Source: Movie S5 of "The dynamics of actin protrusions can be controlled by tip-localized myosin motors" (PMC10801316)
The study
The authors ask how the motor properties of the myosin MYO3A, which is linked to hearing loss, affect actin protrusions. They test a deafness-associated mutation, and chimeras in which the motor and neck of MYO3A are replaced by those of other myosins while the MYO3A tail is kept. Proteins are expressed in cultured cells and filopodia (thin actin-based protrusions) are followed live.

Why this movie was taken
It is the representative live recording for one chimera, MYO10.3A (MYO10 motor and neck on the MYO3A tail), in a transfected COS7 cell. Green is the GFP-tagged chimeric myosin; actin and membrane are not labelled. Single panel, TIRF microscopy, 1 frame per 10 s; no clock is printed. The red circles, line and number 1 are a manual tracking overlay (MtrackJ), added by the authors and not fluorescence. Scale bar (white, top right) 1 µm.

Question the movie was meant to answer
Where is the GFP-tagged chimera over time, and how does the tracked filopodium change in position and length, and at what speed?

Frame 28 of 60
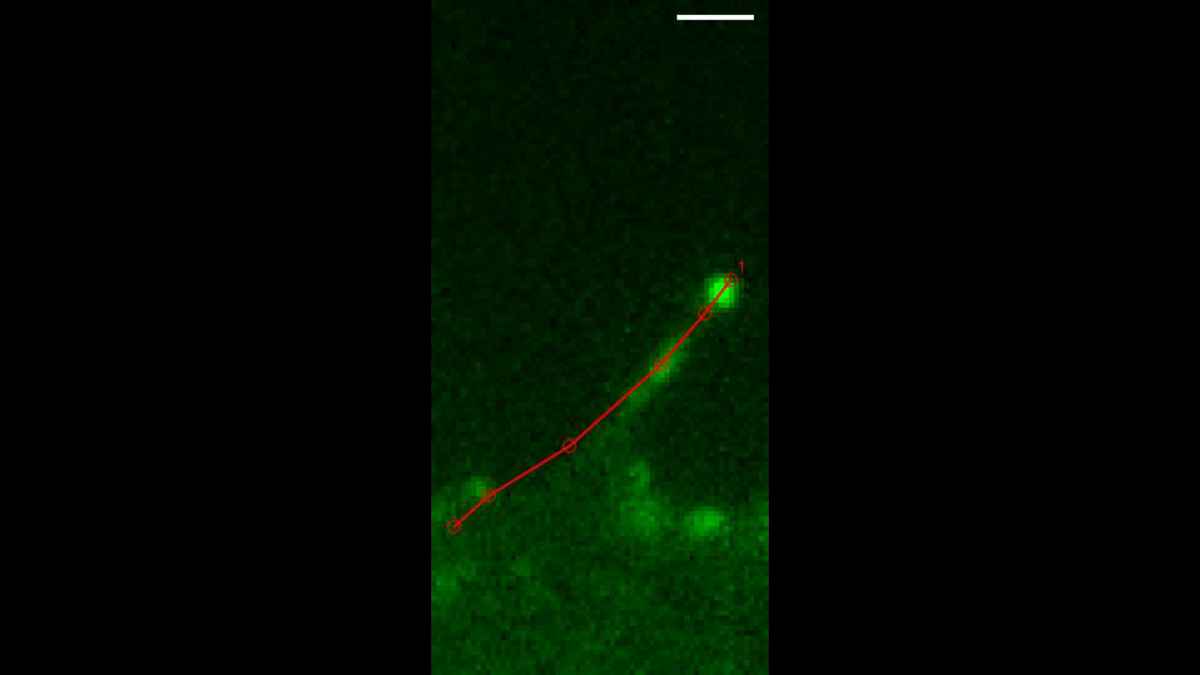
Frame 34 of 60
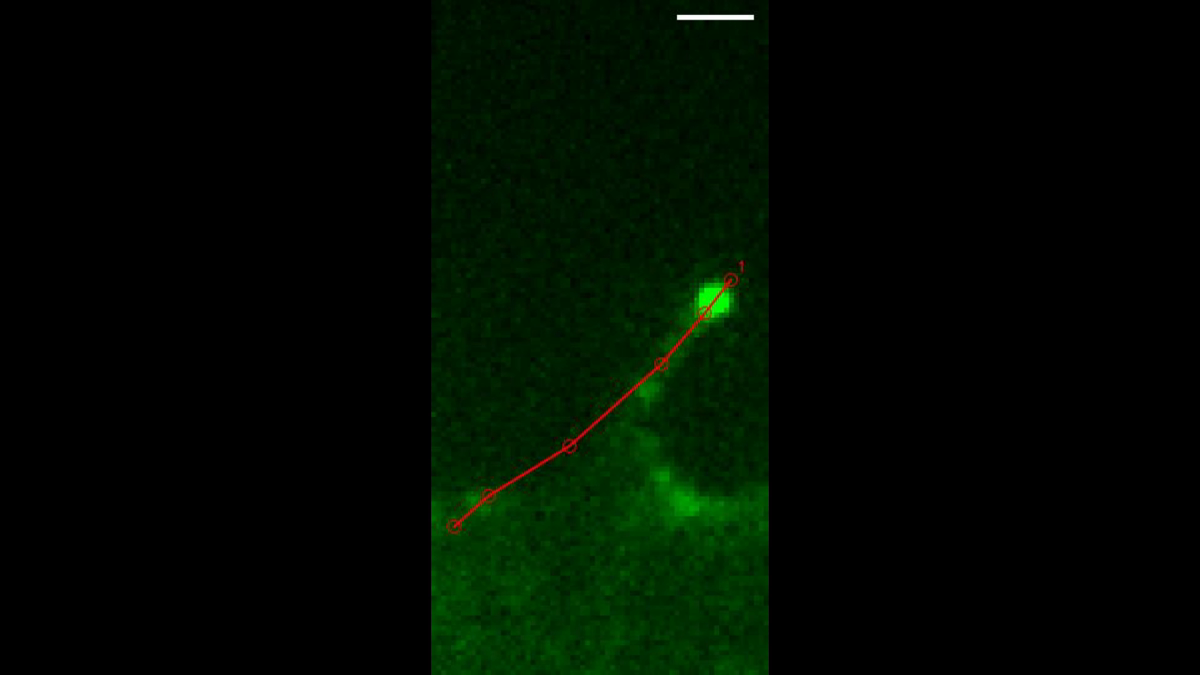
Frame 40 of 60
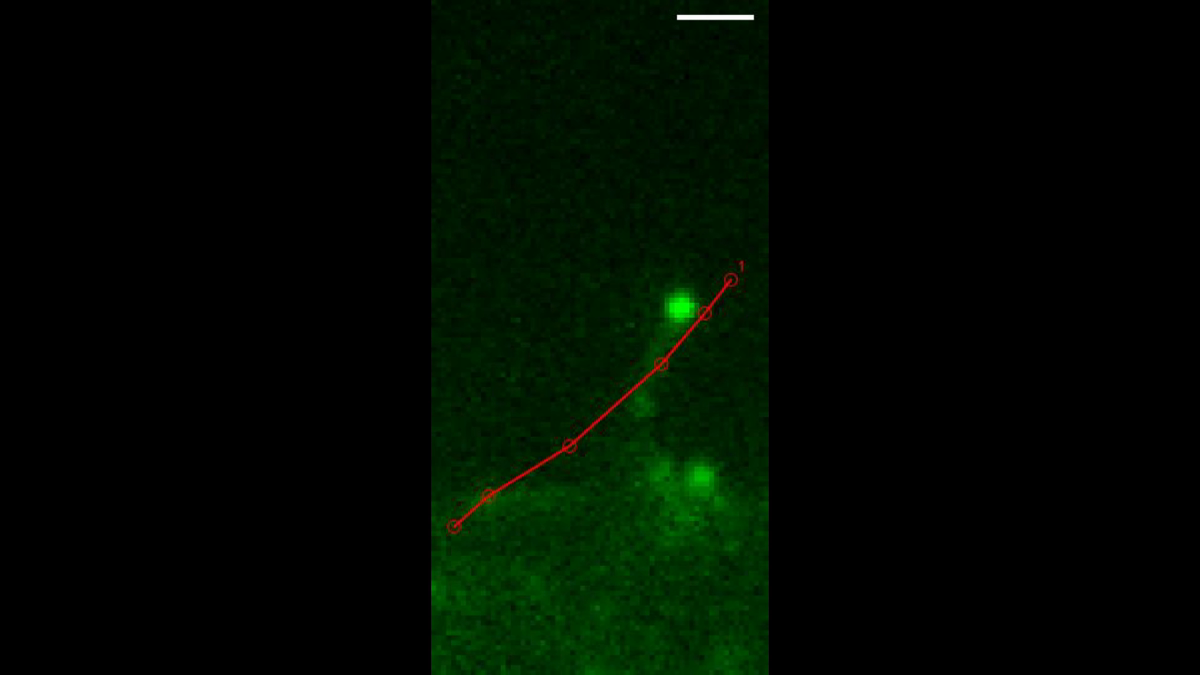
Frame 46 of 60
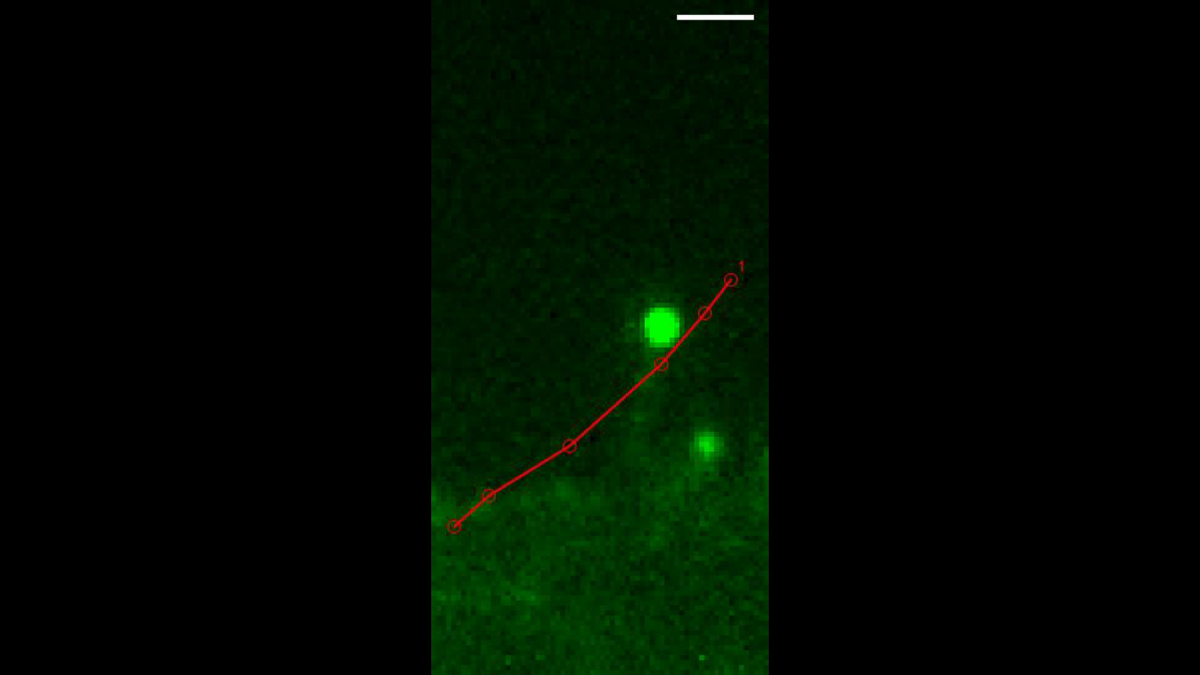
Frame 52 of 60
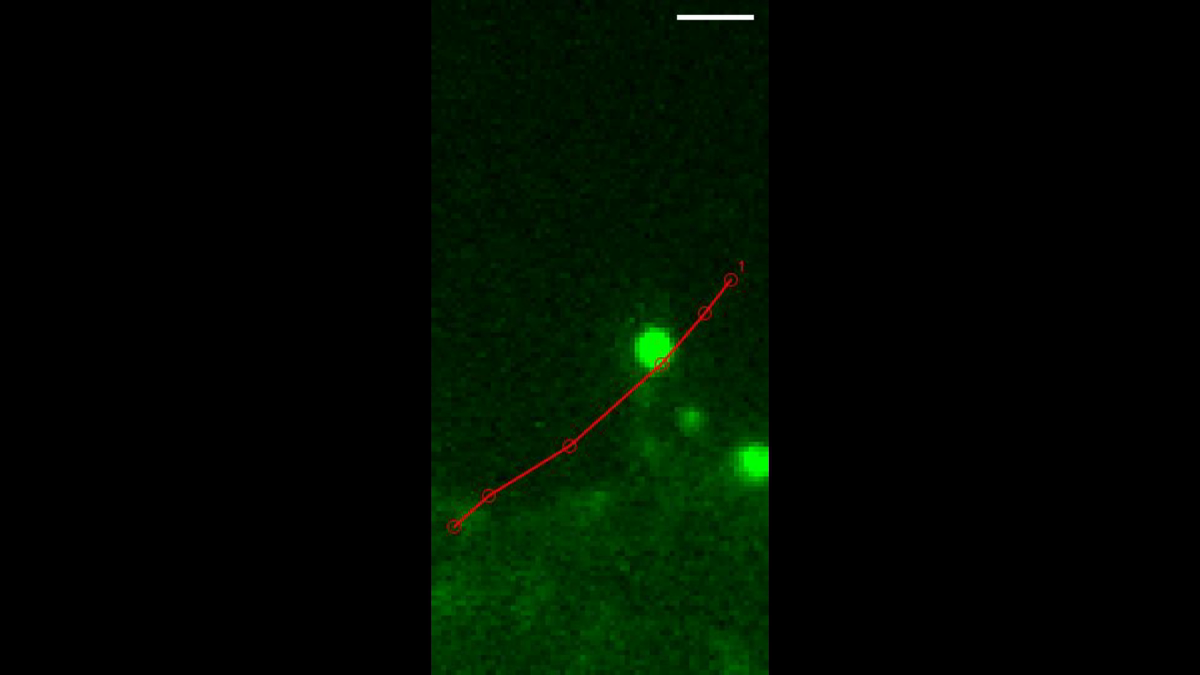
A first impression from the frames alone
Cap dims as the filopodium swings, then becomes brightest and largest while it retracts. Seen: the cap is bright at frame 34, smaller and dimmer at 40, then large and apparently saturated at 46 and 52 while the tip moves back. The cytoplasm does not brighten to match, and the neighbouring spot dims from 46 to 52, so a whole-field change in illumination or focus is unlikely. Established: in other work with full-length MYO10, accumulation stops once retraction begins. Inference: motors may continue to arrive or be concentrated as the bundle shortens, possibly because the MYO3A tail's actin-binding end resists release. This would uncouple tip loading from growth. A tip lifting and resettling in the evanescent field remains a strong alternative.

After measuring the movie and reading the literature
Filopodium cap dims, then brightens, while retracting
In three movies the glowing motor cap on a cell's thin finger fades and brightens again around the time the finger stops and pulls back, but in only one does it end brighter than before, and the tip moving in and out of a thin layer of light could explain much of it.

What cannot be tested comes first: with one GFP channel in TIRF, no volume marker and no tail deletion, these movies cannot show that motors arrive at a retracting tip, or that the MYO3A tail is responsible.

What is seen: a filopodium carrying GFP-MYO10.3A extends, stops, swings and pulls back. The file contains ten images, each repeated, so the event rests on four exposures. Integrated cap signal is 50, 34, at least 61 and at least 65 at frames 34, 40, 46, 52; the mostly unclipped flank rises 2.3-2.5-fold from frame 40. Cytoplasm is flat. The cap is the brightest of the movie but not the largest: its fitted width is smaller than during early extension. The cap also lost a third of its signal during extension, so falls are not special to arrest.

The shaft empties as growth ends, losing more than half its signal. Cap plus shaft is roughly the same before and after (74, 68, 74, then 71, 74), with a dip to 50 at frame 40; the narrower corridor varies more (68, 56, 63, 46, 65, 69), and the last two values are lower bounds. The simplest account is that the swinging tip briefly rose in the evanescent field, with some redistribution from shaft to cap. This is inference, and tilt alone could mimic it.

Dip and recovery occur in 3 of 3 chimera filopodia that stopped or retracted, but a net gain in only 1 of 3. MYO15.3A goes 57, 36, 18, 42, 52 and MYO5.3A 32, 13, 22, 23, 28, neither passing its earlier level. Their corridor totals are not conserved: MYO15.3A falls from 119 to 27 and ends at 54, under half; MYO5.3A goes 59, 26, 36. That speaks against continued loading as a rule. WT and H442N show no clear retraction.

The source paper tracks filopodia to the end of extension, says the TIRF plane varies, and plots no cap intensity over time in the figures opened (5, 6, 8, S3). Nearest is PMC11527427: full-length Myo10 puncta stay about constant or lose slightly in retraction. ENA can persist at retracting tips and filopodia often leave focus; Myo10 can move to a tip without growth after merger. Uncoupling of tip protein from growth is thus known in kind. What is left is a single brighter cap in a retracting chimera filopodium. Unsaturated, dual TIRF/widefield imaging with a volume marker would decide.

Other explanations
(a) Height change in TIRF alone, no net redistribution, about 30%. For: dip and rebound in 3 of 3; the authors say the TIRF plane varies; tip and shaft dim together in MYO15.3A. Against: in all 3 the shaft does not brighten as the cap recovers; a tilted filopodium could still do this. (b) Continued delivery of new motors from the cell body into a retracting tip (the first reader's idea), about 10%. For: flank rises 2.3-2.5x and clipped caps may exceed the conserved total in MYO10.3A. Against: little shaft signal to supply it; a fall precedes the rise; 0 of 2 other filopodia exceed their earlier level. (c) Another tip entering or overlapping, or mistaken identity, about 5%. For: 10 s gaps, nearby filopodia. Against: continuous steps of 0.3-0.44 µm. (d) Illumination or display: whole-field change disfavoured by flat cytoplasm; clipping accounts for the apparent size.

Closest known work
Nearest: PMC11527427 (opened): full-length Myo10 in U2OS, calibrated epifluorescence, many retractions. Puncta roughly constant on retraction (mean -73 molecules, CI -140 to -10), accumulating during extension. Same: motor puncta followed in retraction. Different: native tail, not TIRF, no net gain. Left as new: one MYO3A-tail filopodium whose cap ends brighter, plus dip-and-rebound in three, cause unresolved. PMC5626553 (opened): ENA can persist at tips during retraction; filopodia often leave focus and such points are excluded. PMC5651867 (opened): Myo10 in COS7 TIRF; retraction then second extension, and fast movement of Myo10 along the bundle to a tip without protrusion after two filopodia merge. PMC10790087 (opened): extension-retraction cycles of Myo10 tail variants; passages read give speeds (FL retraction 35.9 nm/s), not tip intensity. PMC5077179 (not opened, abstract): diffusion plus translocation localizes Myo10.

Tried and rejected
Whole-field brightness change: disfavoured, cell-body median flat. Real enlargement: rejected, width no larger than in extension. Repeated-frame artefact: ten images repeated, but they differ genuinely. Signal conservation as a general rule: fails in 2 of 3 by corridor sum. For MYO5.3A a looser region sum is flat at 49, 52, 52, 48 (frames 34-52) while the corridor rises 26 to 36, so transfer there is method-dependent. WT as noise control: only a rough guide, since early caps are dim and the late search box touched its edge (row 150).

